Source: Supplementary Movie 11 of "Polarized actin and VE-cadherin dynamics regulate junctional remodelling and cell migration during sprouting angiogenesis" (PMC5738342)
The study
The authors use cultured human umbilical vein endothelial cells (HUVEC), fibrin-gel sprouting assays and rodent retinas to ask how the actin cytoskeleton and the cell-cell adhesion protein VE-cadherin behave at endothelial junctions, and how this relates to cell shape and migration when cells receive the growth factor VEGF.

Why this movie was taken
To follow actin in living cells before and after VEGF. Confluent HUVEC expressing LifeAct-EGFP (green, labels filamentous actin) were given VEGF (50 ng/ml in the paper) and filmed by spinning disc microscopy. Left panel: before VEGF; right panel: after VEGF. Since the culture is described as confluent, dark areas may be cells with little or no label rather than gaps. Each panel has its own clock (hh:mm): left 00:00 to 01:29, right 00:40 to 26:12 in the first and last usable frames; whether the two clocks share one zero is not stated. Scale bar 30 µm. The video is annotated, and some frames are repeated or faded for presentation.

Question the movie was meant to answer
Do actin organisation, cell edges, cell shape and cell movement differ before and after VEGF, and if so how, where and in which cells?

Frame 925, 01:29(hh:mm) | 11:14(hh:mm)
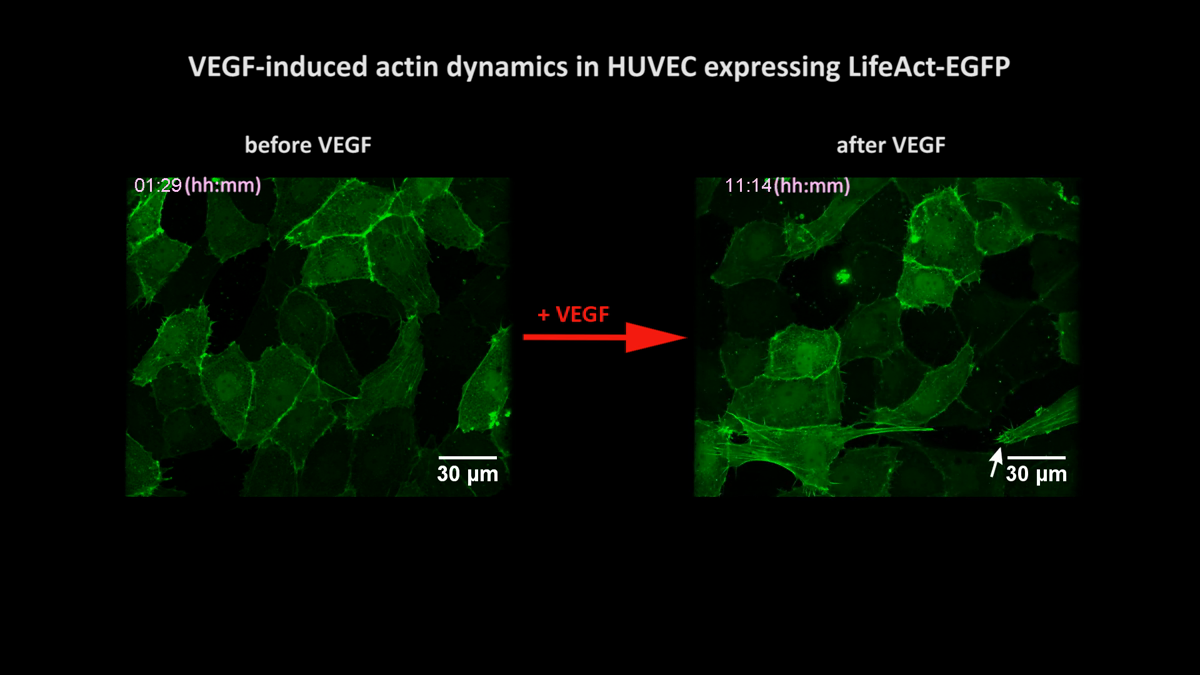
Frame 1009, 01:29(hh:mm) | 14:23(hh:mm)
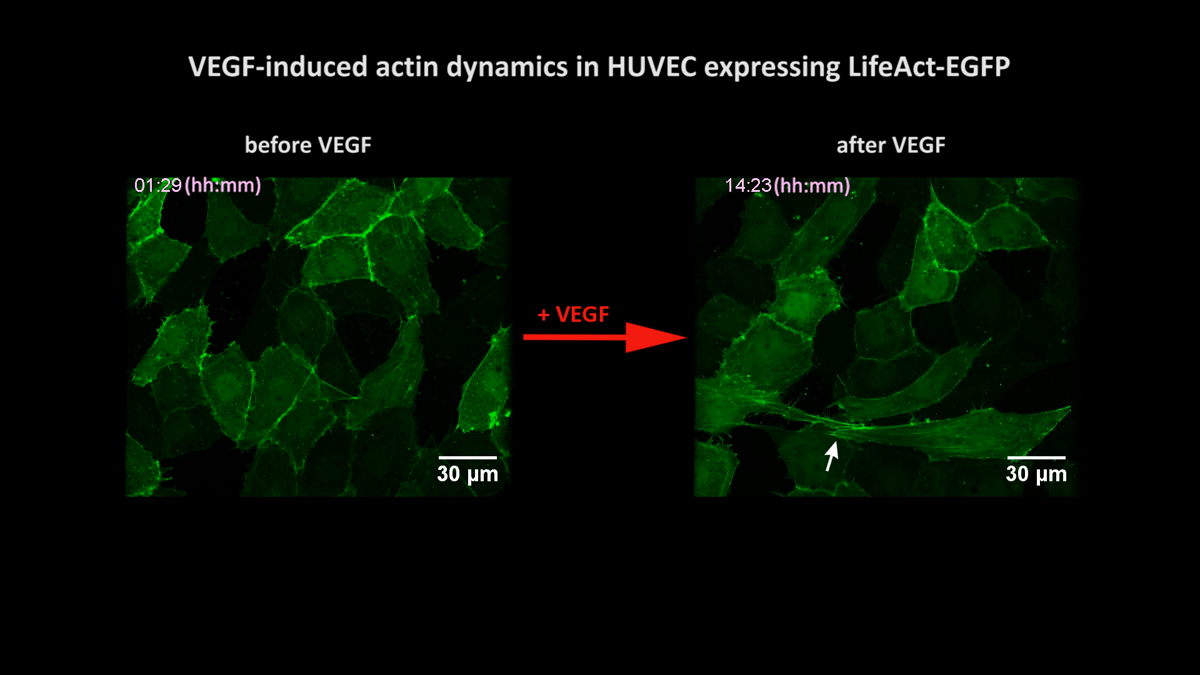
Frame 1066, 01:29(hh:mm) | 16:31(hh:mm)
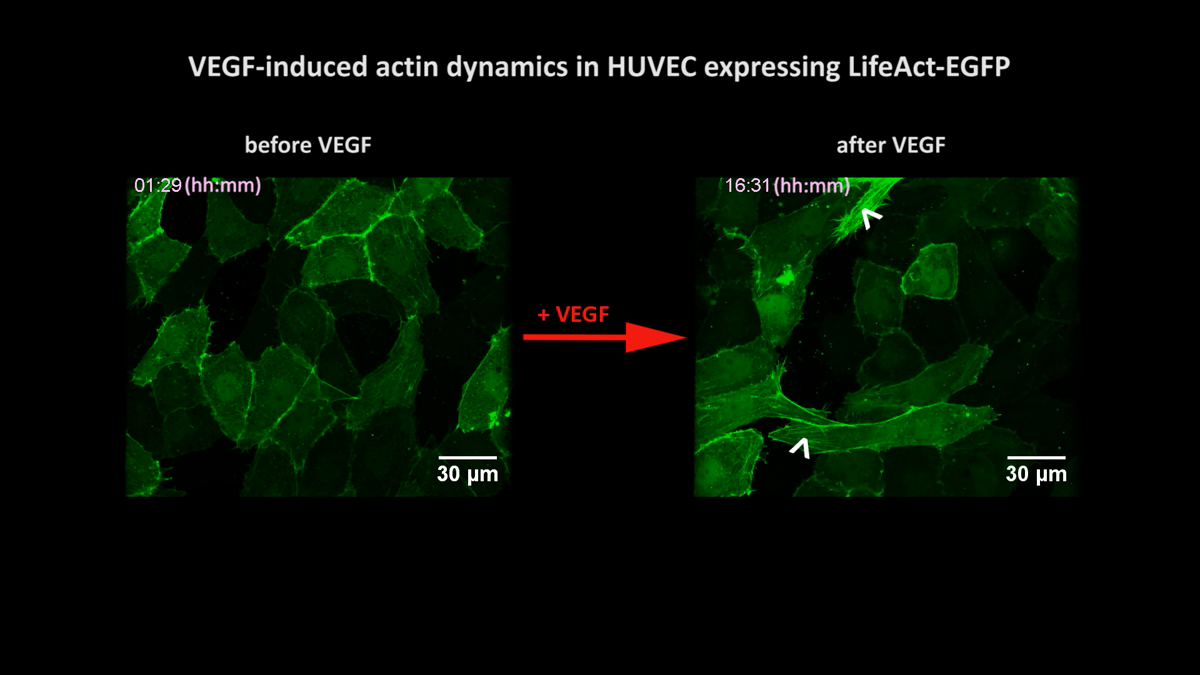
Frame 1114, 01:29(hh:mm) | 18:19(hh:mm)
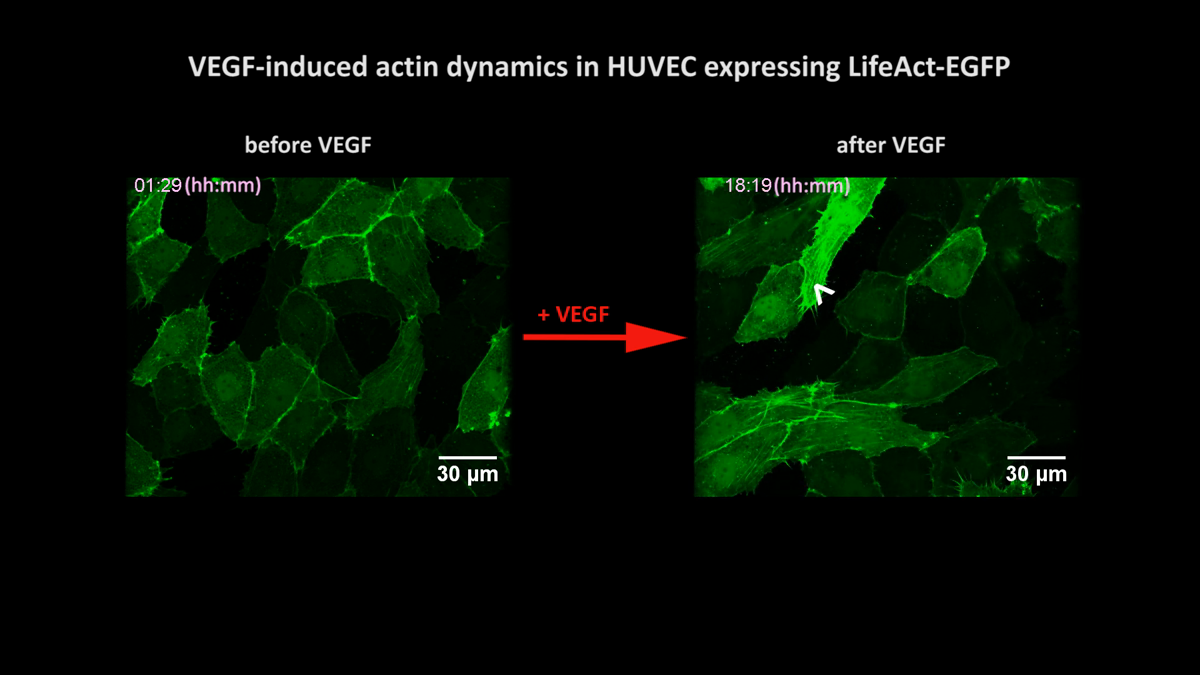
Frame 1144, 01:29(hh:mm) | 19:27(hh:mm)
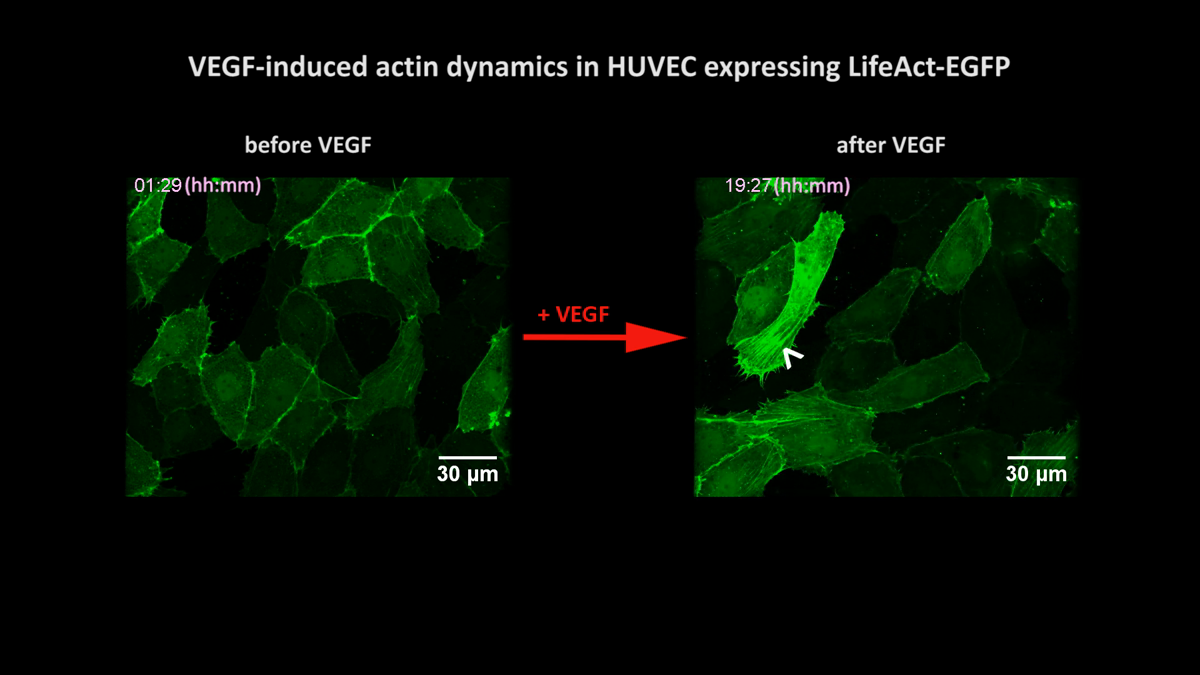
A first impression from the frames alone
Two migrating cells use nearly the same corridor, about 13 hours apart. Seen: the first arrowed cell enters at about 09:46 and elongates along a narrow strip toward the left group. From about 22:43 another bundled cell enters from the same side and follows nearly the same line between the same dim cells, again becoming a long cable-backed band. Earlier the first migrating cell had stretched a process along this axis. Inference: the route may be set by the local environment, for example aligned borders of stable neighbours, weak junctions there, or matrix left by earlier cells. If so, quiet cells would shape where VEGF-activated cells can travel. Two passages in one field could be coincidence.

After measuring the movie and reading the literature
Same direction twice, but not the same lane
Two growth-factor-treated vessel-lining cells crossed the same part of one field about 12 hours apart in nearly the same overall direction, but over most of the way their tips ran about 20 µm apart and between different neighbours, so a reused lane is not shown.

This rests on two cells in one field. No randomised comparison over many fields, matrix label or removal of a neighbour is available, so any cause is untested.

When confluent endothelial cells receive VEGF, some elongate and push between quieter neighbours. The first reader saw two such cells cross the lower right and proposed that they used one corridor.

The passages are real (2 of 2 cells). One cell enters at about 09:46, the other at about 21:35-22:00; each lengthens into a stress-fibre-rich band pointing at the left group. Repeated images or drift do not explain this.

The shared corridor does not hold up (1 of 1 pair). Tip paths coincide only near the left group; across the right part they are 18.5 µm apart on average, and advancing bodies overlap by 2-15%. Random parallel lanes would be as close in about one draw in five. Against this, counting the first cell's later, wider body raises swept overlap to 67%, although about a fifth of vertical shifts match it. Neighbours differ: the first cell entered a near-black space, a gap or an unlabelled cell, below a dim cell. Dim cells then filled the strip, and the second cell ran along the spindle cell's edge above them.

What the cells share is overall direction, -9 and -11 degrees. I expected the quiet cells to be aligned beforehand in both cases. With bright cells masked, that fails for the first cell: the strip lay at -44 degrees before it came, then near -16 during its passage. It lay at -10 and -12 before the second cell, close to that cell's path. So the neighbours turned with or after the first passage. That is compatible with the first cell aligning them, but the left group's process already lay along this axis beforehand.

Other cultures give limited support for persistent local direction. At 12 h, axis memory is clear in one VEGF-responsive movie of three, moderate in a second and unclear in the third. The PBS field showed none even at 2 h, so it is no useful negative.

The simplest account is coincidence plus a roughly shared direction. Orientation-linked endothelial streams are known (PMC9120158), as is footprint memory in isolated epithelial cells (PMC8257581). The source reports one-directional migration and shows the second cell in Fig. 7b; Figs 4, 7 and 8 and Supplementary Fig. 7 contain no route comparison. A broad zone left by the first cell remains possible, not shown.

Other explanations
1. A1's passage realigned its neighbours or left a broad cue, and A2 used that zone (about 12%). For: dim cells turned from -44 deg before A1 to -10/-16 deg during and after it and stayed so until A2; swept overlap 67%; footprints guide isolated MDCK cells (PMC8257581). Against: A2 was ~20 µm off A1's tip line and between other neighbours; 22% of vertical shifts match the overlap; the left group's process already lay along this axis before A1 (frames 868-886), so A1 need not be the cause; no matrix label.
2. Both cells are drawn to or contact the left group, so paths converge there (about 14%). For: convergence to 2.9 µm only at x<900; A1 met a cable-like process from that group. Against: converging on an end point is not proof of attraction.
3. Quiet neighbours form a fixed corridor (about 5%). For: the spindle cell persists. Against: neighbour order and borders changed, and the dark space had gone.
4. Artefact: drift, repeats, splicing (about 4%). Against: no repeated images in the moving VEGF segment; the spindle cell stays on the kymographs.

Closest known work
Nearest opened: PMC9120158. HUVEC monolayers on grooves form antiparallel corridors relatively constant over 24 h; flat controls show only local domains of aligned, coordinated movement. Same: local orientation goes with shared direction. Differs: groove-imposed cue, no VEGF in the passages read. PMC8257581 (opened): isolated MDCK cells leave fibronectin/laminin footprints that guide later movement; differs in cell type, no neighbours, direct tests. PMC5738342 (opened, source): one-directional migration of elongated cells; no route comparison found. PMC10431708 (abstract only): fibroblast tracks guide cancer cells. PMC4776176 (abstract only): endothelial leaders linked to followers by actin cables. Left as new: only the untested sequence in one field, neighbours turning around A1 and a second cell arriving along that axis 12 h later.

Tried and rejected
Tip thresholding failed where A1 met the left group (frames >=976) and A2 merged with it (>=1267): two A1 and three A2 points were read by eye. The first orientation measure could include edges of A1 and A2; it was replaced by one with bright cells dilated out, whose undilated comparison returned empty masks and is discarded. The earlier idea that pre-existing alignment guided both cells was dropped because the strip was at -44 deg before A1. Swept overlap (67%) is unspecific and partly contaminated. A third bright cell from the bottom edge (frames ~1105-1195) may be A2 turning the corner, but it leaves the frame.

